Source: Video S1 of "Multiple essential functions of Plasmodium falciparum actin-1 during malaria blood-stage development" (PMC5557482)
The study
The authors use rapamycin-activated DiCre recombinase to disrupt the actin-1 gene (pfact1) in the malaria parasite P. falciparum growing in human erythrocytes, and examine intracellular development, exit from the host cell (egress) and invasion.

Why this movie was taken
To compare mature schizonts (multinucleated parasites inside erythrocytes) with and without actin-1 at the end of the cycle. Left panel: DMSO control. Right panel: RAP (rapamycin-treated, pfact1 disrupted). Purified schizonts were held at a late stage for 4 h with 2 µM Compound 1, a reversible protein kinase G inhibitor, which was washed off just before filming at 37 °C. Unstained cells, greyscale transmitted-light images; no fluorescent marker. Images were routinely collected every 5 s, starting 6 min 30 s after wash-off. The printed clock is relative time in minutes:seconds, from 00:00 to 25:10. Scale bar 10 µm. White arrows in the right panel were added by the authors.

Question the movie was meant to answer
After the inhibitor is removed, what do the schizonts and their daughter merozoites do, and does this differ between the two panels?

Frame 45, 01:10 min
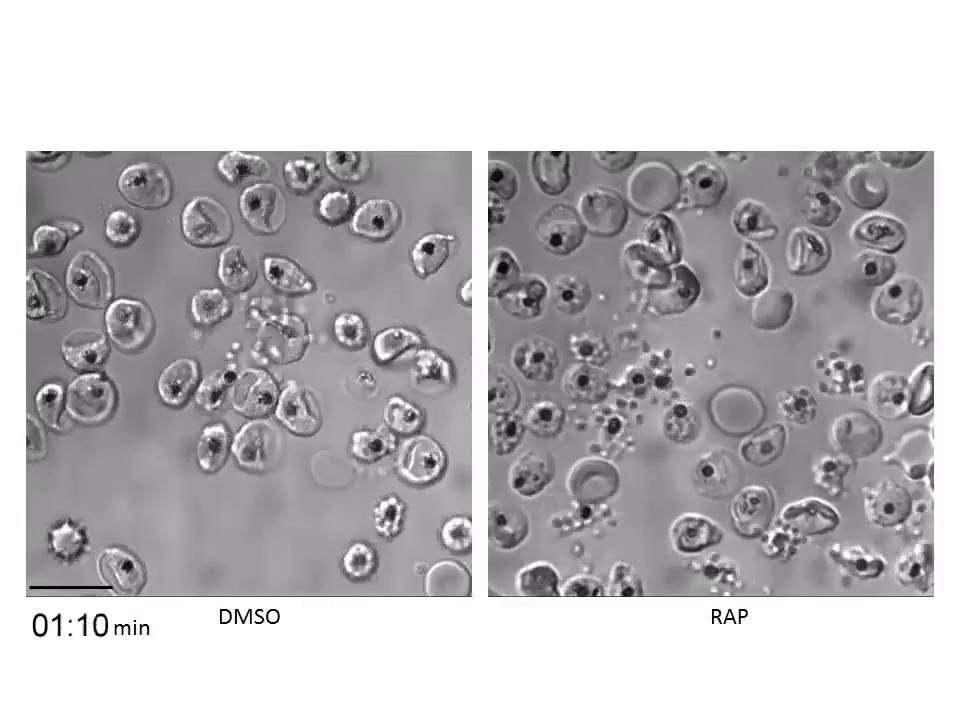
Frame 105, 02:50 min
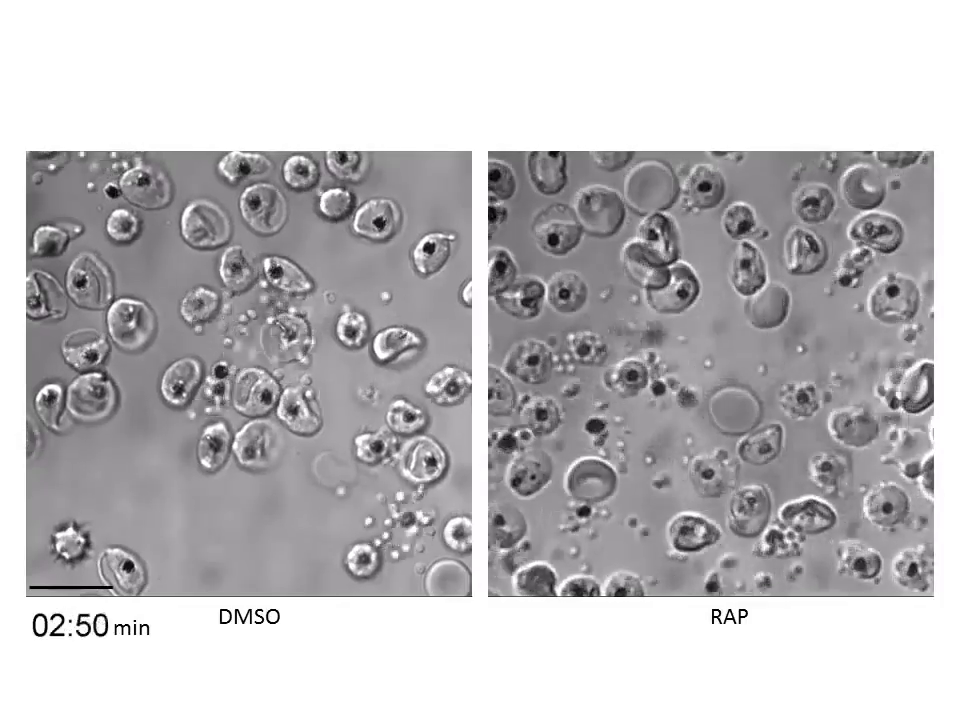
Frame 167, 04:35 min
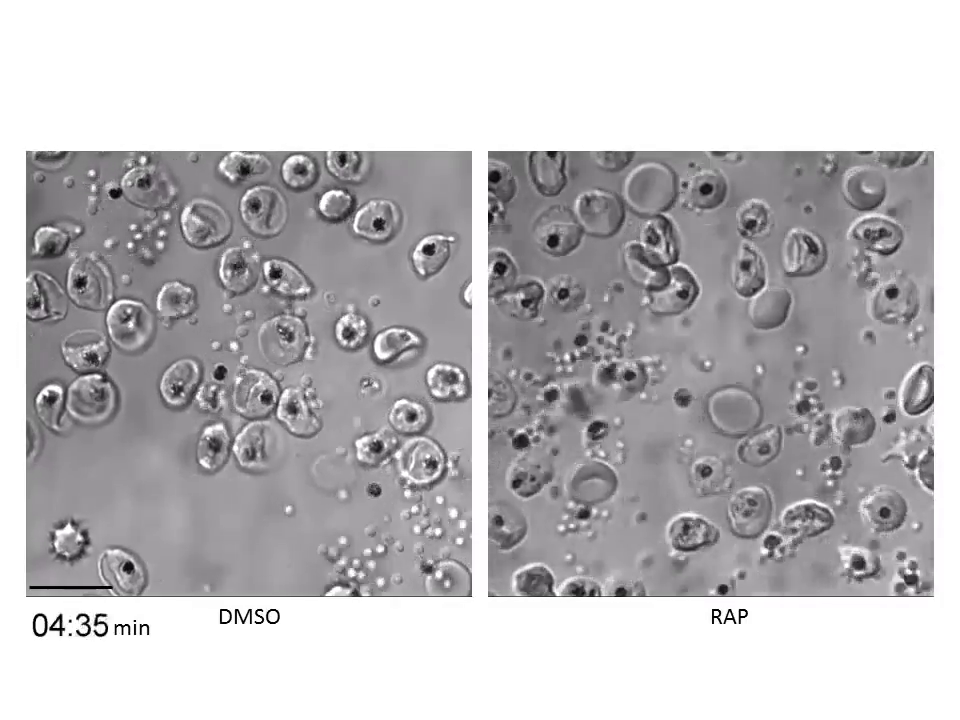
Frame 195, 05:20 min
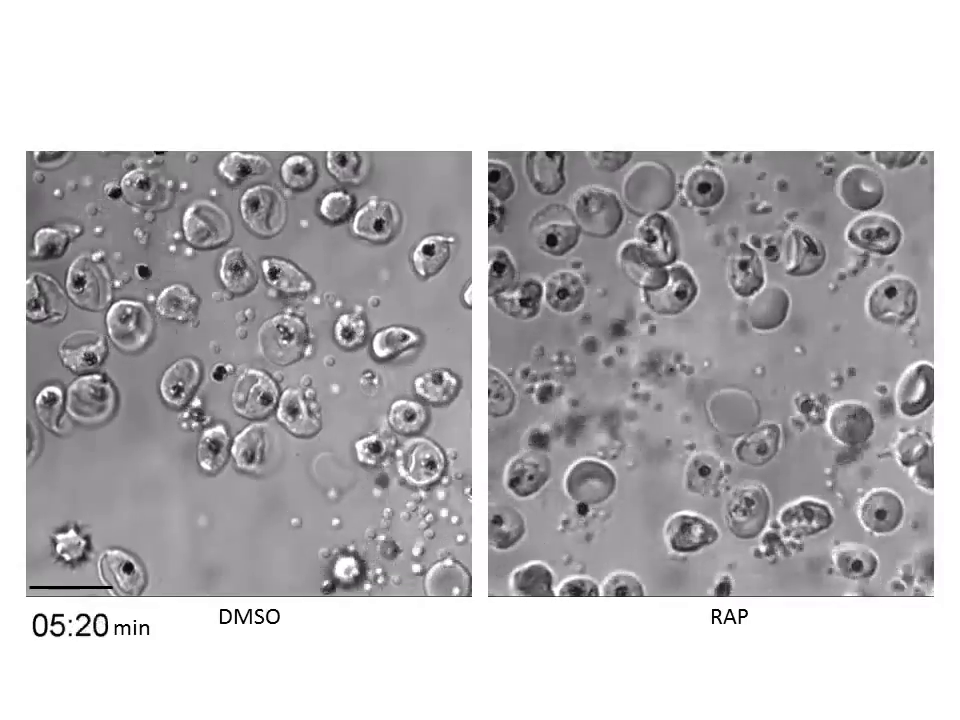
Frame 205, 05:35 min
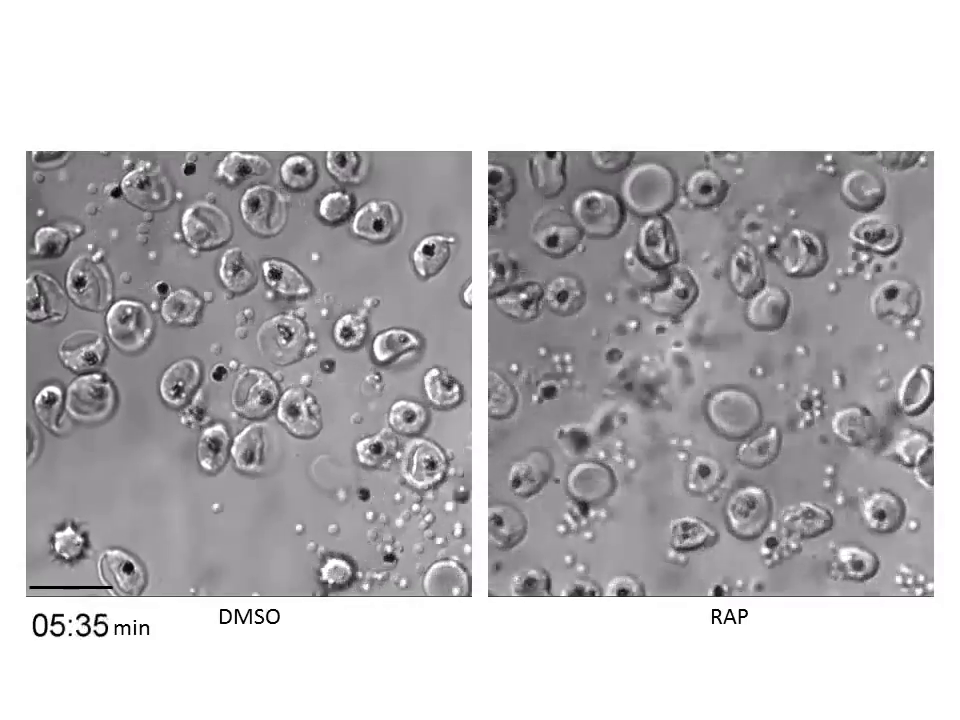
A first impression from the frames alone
The control schizont deformed by merozoites at 00:40-01:10 appears to stay restless for about ten minutes and then rupture. Seen: an infected cell in this position flattens and roughens at 00:40-01:10 as released merozoites gather on it. Its outline differs in most later sampled frames (01:25, 02:50, 04:15, 05:35, 09:10). It is round with resolved merozoites by about 10:30 and gone at 11:15. The notes treated these as separate episodes, and note 9 said the shape change did not lead promptly to egress; the contact sheets suggest one cell. Established: ordinary rounding precedes egress by minutes. Inference: either this is an unusually long mechanical prelude, or merozoite contact weakens or primes a neighbouring schizont. The second idea would give a route for one egress to influence the next.

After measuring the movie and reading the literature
Restless infected cell bursts; no contact trigger seen
One malaria-infected blood cell did turn, round up and burst after about eleven minutes, but it was already changing shape before any visible burst in its field and with no released parasite seen touching it, and touched cells in the field did not burst more often than others.

Released from their egress block, mature schizonts change shape and burst over the next half hour. The proposal was that one control schizont was deformed by merozoites from the first burst, stayed unsettled for ten minutes and then opened, so that one egress might prime the next. The experiments that could show this (a calcium reporter, blocked attachment, many fields) are not available here.

The cell identity is right: one schizont is followed from frame 1 to rupture between frames 409 and 411. It is restless, second of 19 tracked cells in shape change, with a median of 0.195 against 0.042-0.116 in seven others that ruptured. Its activity falls as it rounds but rises again at frames 369-393, so it does not simply calm down.

The contact claim fails for this cell. It is changing at frames 1-9; the first visible burst is at frame 11, some 23 µm away. No merozoite is seen touching it through frame 231 in the close-ups, and only sparse passers-by follow. The bright material on it is probably its own folded contents.

A landmark count at frame 207 gives 2 of 10 touched infected cells rupturing later, against 3 of 19 not clearly touched. Thirteen rupture times show no spatial clustering (p = 0.72). Both tests are small, and contact was scored by eye. Four ruptures did closely follow a near neighbour, and the restless, touched cell R2 became somewhat more active after contact, though it never opened. These leave a weak influence possible.

An irregular-to-round prelude is seen in 3 of 13 control ruptures and in one RAP schizont. N3 began rounding without visible contact but was touched later; G carries unresolved specks at its edge; the RAP cell was surrounded by merozoites. Ten control ruptures lack a visible prelude, partly because cells were already round or lobed when filming began, and A burst without rounding.

The most likely account, at about 75%, is the ordinary pre-egress shape programme in a loosely settled cell whose tumbling exaggerates its changes. Pure tumbling unrelated to egress remains a real alternative, since R2 moves as much and survives. Stage and mechanism are inferred, not seen. Published control schizonts take 6.8 ± 0.6 min (SEM, n = 55) over this transformation (PMC3564835), so at least eleven minutes is long but within the implied spread.

The source-paper text and figures read do not discuss this prelude. Nothing here is evidence that egress spreads between cells.

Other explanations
1) Merozoite contact primes egress, about 4%. Test run after the fact, scored by eye by one reader at frame 207: of 10 clearly touched infected cells, 2 later ruptured (N1, N4); of 19 not clearly touched, 3 (T, G, N3) (fates). That is 20% against 16%, no difference, but too few cells to exclude an effect. R2, touched from about frame 45-49, is intact at 917. For it: N3 gains spots at its edge by about 201-221 and many after 421; the RAP cell has merozoites around it from about frame 51 while it changes shape, so neither is an untouched control throughout; G has unresolved dark specks at its edge at 37-85. R2's shape change also rises after contact, from 0.16-0.25 before to medians 0.245-0.273 later, so contact may increase movement without causing egress.
2) Soluble signal from a burst cell, about 4%. Thirteen rupture times: distance against time gap r = -0.09, permutation p = 0.72; weak test. Against my reading: 4 of 12 later ruptures (E, X, B, H) follow a nearer earlier one by at most 1.5 min within 5-8 µm, and N3 follows N4 by 2.2 min at 4.6 µm. Bursts before filming or outside the field are unseen.
3) Passive tumbling unrelated to egress, about 16%. For: R2 moves as much (5.3 px per 20 s) and never opens. Against: T loses its folded form.
4) Two cells confused, below 1%.
Focus steps near frames 45 and 339 inflate single values but do not create the motion.

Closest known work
Nearest: PMC3564835 (opened passages): control schizonts undergo shape transformation lasting 6.8 ± 0.6 min before egress. Same: shape change, then rupture. Differs: no Compound 1 stall, no merozoite-contact question. What is left: one unusually mobile example lasting at least 11 min, which is not a new kind of event.
PMC3649973 (opened passages): source of the wash-off filming; virtually complete egress within 30 min. Same: staggered rupture after release. Differs: individual shapes not followed in the passages read.
PMC4608996 (opened passage): movement of merozoites inside the cell before rupture is described as well documented. Differs: not whole-cell turning over minutes.
My searches found no report of merozoite contact or a released factor triggering neighbouring egress; those searches were limited to open titles and abstracts.

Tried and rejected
Outline segmentation merged T with its neighbours, so outline roughness was not plotted. A script importing an absent library failed. Automatic merozoite counts were swamped by cell edges, so contact was scored by eye. The tracker slipped for some cells: U2, and tracks F and U6 follow adjacent intact cells, not the cells that burst; they serve only as non-rupturing comparisons. My earlier statements that N3 and the RAP cell were barely touched, and that G had no visible contact, were too strong and are corrected here. The clustering test used frame 153 for B; rupture is visible at 151.

